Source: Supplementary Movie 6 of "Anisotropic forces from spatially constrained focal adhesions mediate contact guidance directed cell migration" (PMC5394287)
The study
The authors plate breast and pancreatic carcinoma cell lines on collagen-coated surfaces carrying parallel nanoscale ridges and grooves, a model of aligned collagen fibres. They film the cells and ask how different cell types sense and respond to the alignment.

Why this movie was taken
Cultures of AsPC-1, a human pancreatic carcinoma line, contain both elongated, mesenchymal-like cells and rounded, amoeboid-like cells. This movie is the example of the rounded type on the aligned surface. No drug treatment is mentioned. It is a greyscale transmitted-light time-lapse, single panel, with no fluorescent marker apparent. The fine vertical stripes are the ridges and grooves, so the pattern axis runs up and down the image. Most experiments in the paper used 800 nm ridges and 800 nm grooves; the size is not stated for this movie. No label marks which cell is meant. There are 12 frames, with a printed clock from 0 to 55 min, so about 5 min apart if evenly spaced. Scale bar 20 µm.

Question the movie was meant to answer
What shape and protrusions does a rounded AsPC-1 cell show over time, and how does it move, if at all, relative to the ridges?

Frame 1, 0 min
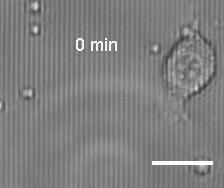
The system is a single AsPC-1 pancreatic carcinoma cell on collagen-coated ridges, which stand in for the aligned collagen around tumours. Such a cell normally grips collagen through integrins, pushes its edge out by actin polymerisation and pulls with actomyosin. In elongated, mesenchymal-like cells, ridges are known to bias adhesions and protrusions along their axis, so the cell aligns and migrates that way. Rounded, amoeboid-like cells generally rely more on cortical contractility and weaker adhesion [PMC13286362], and may read the same ridges poorly. The movie asks whether this cell's protrusions and movement follow the pattern.

At the start the cell is compact, about 16 by 21 µm, with a thick, granular body and a sharp refractile margin, suggesting a cortex under tension and little spreading. It is not featureless: a thin, faint sheet extends roughly 7 µm from its lower end. At the opposite end a smaller knob, possibly a ruffle or bleb, carries a faint strand beyond; the larger bright spot beside it looks like the free particles nearby and need not belong to the cell. Sheet and strand both lie near the ridge axis, but one frame cannot separate guidance from chance, or advancing protrusions from retracting tails. The ridges show through the body, so stripes within it need not be stress fibres. No direction of travel can be assigned yet.

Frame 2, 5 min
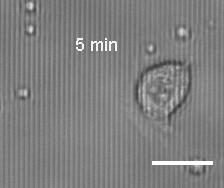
The cell is crawling, and it crosses the ridges rather than following them. After correcting for a small field drift shared by the surrounding particles, its body has moved about 10 µm in 5 min, roughly 2 µm/min and about 40 to 45° off the pattern axis. The faint sheet now fringes the leading lower side, and the body has moved toward and partly over its former position, so it is a protrusive front, not a retracting tail. Actin polymerisation probably drives this lamellipodium-like sheet while actomyosin pulls in the smooth rear, which narrows to a corner. Front and rear advance by similar amounts and the cell stays compact, suggesting adhesions that release quickly; passive drift is unlikely given the persistent, front-facing sheet.

The bright spot beside the upper margin stayed on the substrate as the cell left, which confirms that it was a particle. One step cannot yet show that guidance is weak.

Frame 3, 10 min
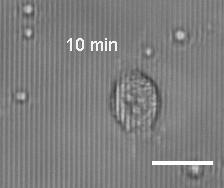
The cell keeps crawling and turns further across the ridges. Measured against the stationary particles, its body moves about 9 µm in 5 min (roughly 1.8 µm/min), now some 70° off the pattern axis. A second displacement of similar speed supports persistent migration, and the ridges are evidently not confining its path.

The rear corner has been drawn in, leaving a smooth, rounded trailing edge that advanced slightly farther than the front. Actomyosin contraction with rapid adhesion release would explain this. The cell is only mildly longer along the ridges (about 16 by 20 µm), so its long axis does not predict its heading.

The broad sheet has shrunk to a fringe, and a faint thread about 8 µm long now runs below the body, parallel to the ridges. It lies on ground the body never covered, so it is more likely a new, thin actin-based protrusion than a retraction fibre left behind. The ridges may therefore direct this fine probe while the body travels across them; contrast is too weak to see how it grips. The upper margin has also become less sharply refractile, perhaps where the edge is thinning or ruffling.

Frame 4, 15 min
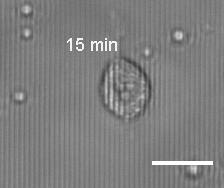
The cell has changed course: it withdraws its lower protrusions and crawls toward the opposite end, so the along-ridge part of its movement is now opposite to that of the first step. Relative to the stationary particles, the body moves about 5 to 6 µm in 5 min (roughly 1 µm/min, near half the earlier speed), about 35° off the pattern axis.

The thread below the cell is gone and that margin is now nearly closed and rounded. Beyond the upper end a faint streak has appeared, close to the ridge axis; if its pieces on either side of the clock are continuous, it reaches about 15 µm ahead of the body. It lies on ground the cell has not crossed, on the side the cell is moving toward, so it is probably a thin leading protrusion rather than a tail. Actin assembly probably shifted to that end while contraction emptied the old one, with the slowing reflecting this repolarisation.

The cell keeps its compact 16 by 21 µm shape and shows no broad lamella or blebs.

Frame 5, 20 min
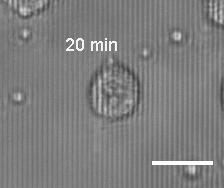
The cell is now moving mainly across the ridges, and more slowly. Relative to the stationary particles, its body shifts about 3 µm in 5 min (roughly 0.65 µm/min), some 65 to 70° off the pattern axis. The upward-directed run seen at 15 min has not continued, so that step was a brief excursion rather than a settled new polarity. Competing, short-lived actin fronts would explain the slowing and turning, although the flank it moves toward shows no clear lamella.

The outline becomes slightly rounder (about 16 by 19 to 20 µm), as expected if cortical tension dominates over adhesion to the ridges. The upper streak is gone, leaving a knob 1 to 2 µm across at that margin, perhaps a small bleb or the remnant of the withdrawn process. A faint thread about 10 µm long now runs below the cell, parallel to the ridges and over ground the body never covered. It is probably another thin protrusion, so fine probing along the ridges seems to switch ends within minutes while the body slides across them.

Parts of other cells have entered at the field edges; the one at the upper left advanced at least 5 µm, so this cell is not alone in being motile.

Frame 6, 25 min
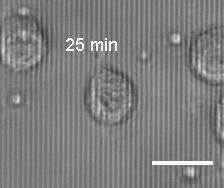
The cell has almost stalled. Relative to the stationary particles its body moves only about 1 to 1.5 µm in 5 min (roughly 0.3 µm/min), too little to give a reliable heading. It stays compact, about 16 by 19 µm. The long lower thread of 20 min has been withdrawn, and a thin strand at least 4 µm long now rises from the less distinct part of the upper margin toward the clock, which may hide its tip. Fine probing along the ridges thus continues although the body is nearly still. Probably no actin front grips well enough to dominate, leaving cortical tension to hold the cell round.

The neighbours contrast sharply. The rounded cell at the upper left advanced about 17 µm (over 3 µm/min) nearly parallel to the ridges, covering a particle in its path. Two cells at the opposite side also shifted several micrometres or more the same way. This may be active migration with some guidance; unequal displacements argue against uniform drift, but flow carrying weakly attached cells cannot be excluded. Roundness alone therefore does not predict crossing the ridges.

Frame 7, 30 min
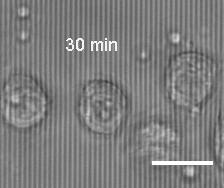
The cell has started moving again after its near-stall and, for the first time since the 15 min reversal, has a clear component toward its original leading end. Measured against the stationary particles, its body moves about 4 µm in 5 min (roughly 0.8 µm/min), some 30 to 35° off the ridge axis. It stays compact and round, with no clear lamella, bleb or thread. The indistinct upper margin is sharp again and its strand is gone, so that end did not become a front. Renewed cortical contraction with weak adhesion could explain this.

The left neighbour covers about 19 µm almost parallel to the ridges, uncovering one particle and passing over another without displacing either. The right neighbour moves about 11 µm obliquely, bearing a small knob at its lower end. A blurred, probably unattached cell has also appeared, above or below focus. With every attached cell now sharing a downward component, flow acting on loosely held cells is a stronger alternative than I allowed at 5 min, though the central cell's earlier reversal argues against steady flow alone.

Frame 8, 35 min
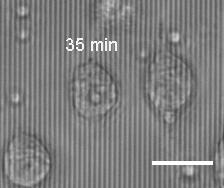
The cell has reversed again and now crawls back toward its upper end. Relative to the stationary particles its body moves about 6 µm in 5 min (1.2 µm/min), roughly 30° off the ridge axis. That end narrows to a blunt point while the opposite margin loses its sharp edge. No broad lamella appears, so a small actin front or cortical contraction could be driving it. Its along-ridge movement has now changed sign three times, counting the small return at 20 min, which suggests unstable polarity rather than commitment to one direction along the ridges.

The neighbours diverge: the left one runs about 20 µm downward, almost parallel to the ridges, while the right one crosses them by about 7 µm. Such different headings weaken the shared-flow explanation I strengthened at 30 min and favour independent migration. The blurred cell of 30 min is gone from its place and a blurred cell now lies near the upper edge; whether it is the same one cannot be told, but unattached cells do move or leave within one interval. The right cell's knob has travelled with it and enlarged to about 3 µm, so it is attached, probably a bleb or small protrusion. It points along the ridges while the cell moves mainly sideways in this interval.

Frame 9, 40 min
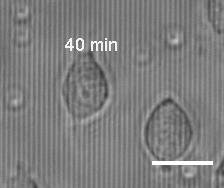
The cell keeps its upward polarity for a second interval, but slides across the ridges as it goes. Relative to the stationary particles, its interior moves about 3.5 µm (roughly 0.7 µm/min), some 50° off the ridge axis; a focus shift in this interval makes the heading less certain. The upper end draws into a taper along the ridges, partly hidden by the clock, while the lower margin hardly advances, so the cell lengthens to at least 22 µm by about 15 µm. Probably a narrow actin-driven front is pulling ahead of a rear that releases late. A short, thin projection, about 4 µm, also shows at the lower corner, so the opposite end is not purely a retracting rear. The bright lower rim is likely a focus effect, not a lamella.

The right neighbour runs about 14 to 15 µm downward (nearly 3 µm/min), almost parallel to the ridges, with a pointed rear. A knob of similar width, about 3 µm, still leads at its lower tip, just beyond the scale bar, so the cell has now moved the way its knob pointed. The left neighbour also continues downward, leaving the field. The central cell's opposite course again argues against simple shared flow.

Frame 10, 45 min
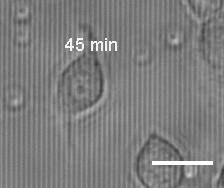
The cell is now putting out narrow processes along the ridges from both ends. At the upper end nothing showed beyond the clock at 40 min; now a process about 3 µm wide, hooked at its tip, emerges at least 4 µm further on, giving an overall length near 30 µm. The clock hides the middle, but the process lines up with the taper, which supports the front inferred at 40 min. At the lower corner the short projection of 40 min has become a thread about 10 µm long, parallel to the ridges. It reaches over ground the body never occupied, so it is more likely a growing, filopodium-like protrusion than a retraction fibre. Actin assembly is probably focused at both tips and may be steered by the ridges.

The body lags: relative to the stationary particles it moves only about 2 µm (0.4 µm/min), obliquely, roughly 45 to 50° off the axis. Protrusion is thus better aligned than travel, probably because opposing tips compete and neither yet grips firmly enough to pull the cell.

The right neighbour runs about 12 to 13 µm the opposite way, some 20° off the axis, with a small knob at its rear tip. More cells enter at the upper right.

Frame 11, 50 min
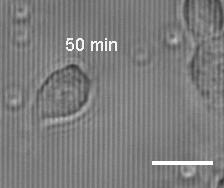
The cell has abandoned its aligned processes and turned across the ridges. The narrow extension that reached past the clock at 45 min is gone, its end drawn back about 13 µm to a blunt upper margin, and the thread below has disappeared too, leaving a compact body about 17 by 18 µm. Relative to the stationary particles the body moves 5 to 6 µm (about 1.1 µm/min), roughly 70° off the ridge axis and slightly downward, away from the upper process. Neither process became a lasting front: the ridges may have set their direction, but that did not set the direction of the cell.

Probably the tips adhered too weakly to resist actomyosin contraction. The flank facing the new direction, already indistinct at 45 min, now runs into a pointed, poorly outlined lower corner, perhaps a competing thin front.

The right neighbour has left the field, presumably still heading downward, which would require at least 17 µm along the ridges. The upper-right cells also advance mainly downward, so guidance or flow remains possible for them.

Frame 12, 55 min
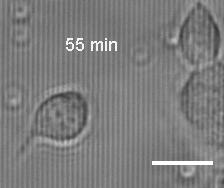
The cell has turned from crossing the ridges to moving almost straight along them, fast again. Relative to the stationary particles its body advances about 8 µm in 5 min (1.6 µm/min), roughly 5° off the axis, with the rear advancing slightly more than the front. It rounds to about 17 by 16 µm, consistent with actomyosin pulling in a weakly held rear.

The lower corner now bears a thin process about 7 to 8 µm long, probably actin-based, which supports the competing front suspected at 50 min. It points some 40° across the ridges while the body follows them, so again protrusion and travel do not match.

Both right-hand neighbours advance 9 to 10 µm in nearly the same direction, the upper one with a pointed rear. Shared guidance or flow could explain this interval. Across the movie, though, this cell stays mostly compact, with short-lived protrusions and headings from nearly parallel to nearly perpendicular, including reversals: motile, but without lasting alignment.

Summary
A rounded AsPC-1 cell crawls by making brief protrusions while its cortex keeps the body compact. Actin assembly, actomyosin contraction and weak adhesion probably drive this, but none is labelled. The cell first crossed the ridges quickly, at about 2 µm/min, with a faint sheet at its front at 5 min. It then reversed along the ridge axis (15 min), slowed and nearly stalled (25 min). It moved downward at 30 min and upward at 35–45 min, tapering at its upper end. Through much of this, faint threads extended along the ridges, at the lower end at 10 and 20 min and the upper end at 15 and 25 min. At 45 min a narrow process and a thread reached out from opposite ends; both were gone by 50 min as the cell turned across the ridges. At 55 min the body moved along the ridges, with a thin oblique process at its lower corner.

Its path totals roughly 57 µm, near 1 µm/min. Net displacement is about 40 µm, roughly 70° off the axis. Its steps add up to a little under 40 µm both along and across the ridges, but the along-ridge steps reversed and largely cancelled, while crossing accumulated in one direction.

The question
The movie answers this partly. The cell is clearly motile and mostly rounded (about 15–17 by 16–21 µm). Its protrusions are short-lived: a faint sheet (0–5 min), thin ridge-aligned threads (10–25 and 40–45 min), a taper and process (40–45 min), and a thin oblique process (55 min). The threads lie on ground the body had not covered, so they are probably protrusions rather than trailing fibres. Clear blebbing is not seen. Individual headings range from nearly parallel (55 min) to about 70° off (10, 20 and 50 min), and comparing 0, 15, 30 and 55 min shows net travel mainly across the ridges. They therefore neither confined nor lastingly aligned this cell's body, although fine protrusions often followed them. One cell, with no flat-surface control, cannot establish weak guidance generally, and faster neighbours running nearly along the ridges suggest variability. The printed clock hides part of the upper protrusions.

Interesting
First, the cell's crossing built up in one direction while its along-ridge movement reversed. It may retain a polarity the ridges do not set, or follow an outside bias. Confidence in the path is fairly high, but in its meaning low. Tracking many cells on ridged and flat surfaces, with rotated patterns, would test this.

Second, rounded neighbours ran nearly parallel to the ridges at about 3–4 µm/min (25–40 min). In the study's separate AsPC-1 recording on ridges, a typical cell moved under 2 µm in 10 min and only about 3% of steps exceeded 10 µm, so these neighbours are unusually fast. They may adhere or contract differently, although flow remains possible. Confidence is moderate in the difference, low in its cause. Bead tracking without flow, combined with adhesion and myosin reporters, could separate these explanations.

Third, protrusion and travel often disagreed: threads and processes pointed along the ridges while the body crossed them, and the 55 min process pointed about 40° across while the body moved along. Tips may sense ridges without gripping enough to steer the body. Confidence is moderate in the mismatch, low in the mechanism. Actin and paxillin imaging with traction measurements, and altered collagen density or integrin activation, would test it.

